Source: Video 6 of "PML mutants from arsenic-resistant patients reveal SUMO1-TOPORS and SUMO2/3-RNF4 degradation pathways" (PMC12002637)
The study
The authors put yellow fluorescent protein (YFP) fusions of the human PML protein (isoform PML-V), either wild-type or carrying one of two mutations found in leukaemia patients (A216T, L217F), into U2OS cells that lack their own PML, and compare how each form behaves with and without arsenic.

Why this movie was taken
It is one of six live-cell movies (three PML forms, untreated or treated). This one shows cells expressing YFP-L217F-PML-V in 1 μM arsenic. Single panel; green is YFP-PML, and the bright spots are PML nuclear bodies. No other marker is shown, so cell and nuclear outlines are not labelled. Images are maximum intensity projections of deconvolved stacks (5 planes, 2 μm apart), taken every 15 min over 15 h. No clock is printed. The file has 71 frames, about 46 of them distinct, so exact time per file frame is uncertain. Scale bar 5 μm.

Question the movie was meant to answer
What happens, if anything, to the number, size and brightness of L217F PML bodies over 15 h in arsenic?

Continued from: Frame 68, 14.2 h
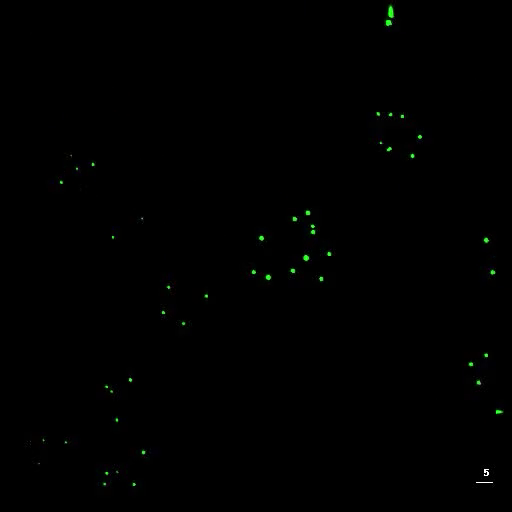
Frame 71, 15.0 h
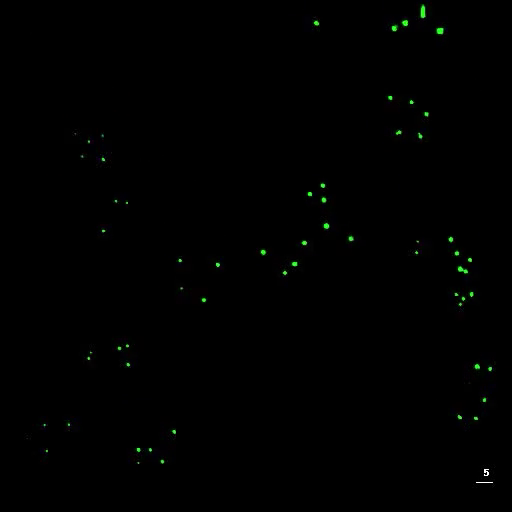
The L217F bodies hold their PML to the last new image, about 13.5 h into arsenic by image count (14.7 h on the label). The central and central-right nuclei keep all 11 bodies, and their summed displayed signal is about 40% higher than when eight bodies were present at 2.6 h. Their newest body touches its large neighbour again but keeps two lobes, so fusion remains unproven. Both partners are bright, so the neighbour's shrinkage reversed and was probably partly depth, not lasting transfer of PML. Bodies return at the right margin as nuclei move inward, supporting exit rather than clearance for their earlier losses.

The final arrangement is not a next state. All nuclei jump together because the last frame repeats the 11.1 h image, so the apparent fission, lost central bodies and regained right-hand bodies did not happen.

Over the recording, L217F bodies remodel locally, apparently fusing and gaining small members, without general degradation. Wild-type bodies in the companion arsenic movie fall from about 110 to about 10, so L217F is strongly resistant by comparison. The failing step (arsenic response, SUMOylation, RNF4 recruitment or extraction) is invisible here.

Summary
PML is a self-assembling scaffold that builds nuclear bodies. From other work, arsenic binding to wild-type PML raises its SUMOylation, which recruits RNF4; PML is then ubiquitinated, extracted by p97 and degraded. None of these steps is labelled here. The L217F mutant forms roughly 50 compact bodies about 1 μm across, and nuclei carry them to the last new image without general dispersal or loss. The labels are not exposure times: ten 15-min steps precede the 0.0 h image, so it is probably at least 2.5 h into arsenic, and the last new image (14.7 h label) is about 13.5 h by image count. The bodies still remodel locally. Pairs appear to coalesce by about 3.7, 6.6, 9.5, 10.5 and 12.1 h, while other touching pairs separate. Small bodies appear and strengthen from about 3.9 h onward. The central and central-right nuclei together hold eight bodies at 2.6 h and 11 by 5.8 h; two apparent fusions reduce them to nine, and two additions restore 11 by 12.9 h. Many local losses reversed, implicating focus or movement across the field margin. The last frame repeats the 11.1 h image.

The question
L217F bodies are not generally cleared, dispersed or consolidated. Field number stays near 50 and total body signal ends within a few percent of the file's first image, after a mid-recording rise as bright cells arrive. In the two central nuclei, number rises from eight to 11 and displayed signal by about 40%. Typical size stays about 1 μm, while apparent mergers enlarge some bodies and small ones grow. Clipped brightness, projection, focus and cell movement make these figures approximate. In the companion movies, wild-type bodies in arsenic fall by about 90% in number and signal, with more than half gone within 3 h, whereas untreated wild type loses only about a quarter to a third over its own recording. L217F therefore resists arsenic-induced clearance in these fields; one field per condition does not give statistics, and the failing step needs biochemistry.

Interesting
First, contact does not decide fusion. The central-right pair touched, separated, then merged about an hour later; a right-hand pair touched broadly and separated. Shell properties or chromatin tethering may set a barrier. I am moderately confident; rapid, finely spaced 3D imaging with a chromatin marker, plus FRAP, would test this.

Second, three of the first four mergers (6.6, 9.5 and 10.5 h) join a small, recently appeared body to an established neighbour. Small bodies usually emerge without a visible neck, so they may assemble from diffuse PML and be absorbed later, or be shed and recaptured. From other work, PML-V exchanges slowly, staying in a body about 16 min on average (PMC2854101), so steady addition between images is possible. I am confident in the pairing, less so in the source, because the faintest spots flicker with depth. Photoactivating one body and following its PML in 3D would distinguish these sources; counting the same events in untreated L217F cells would show whether arsenic matters.

Third, bodies persist in both bright and some dim nuclei, such as the left-hand ones. If brightness reflects expression, saturation of the degradation machinery by excess PML is less likely to explain persistence. Confidence is low, because depth also affects brightness; total YFP per nucleus at controlled expression levels would test it.

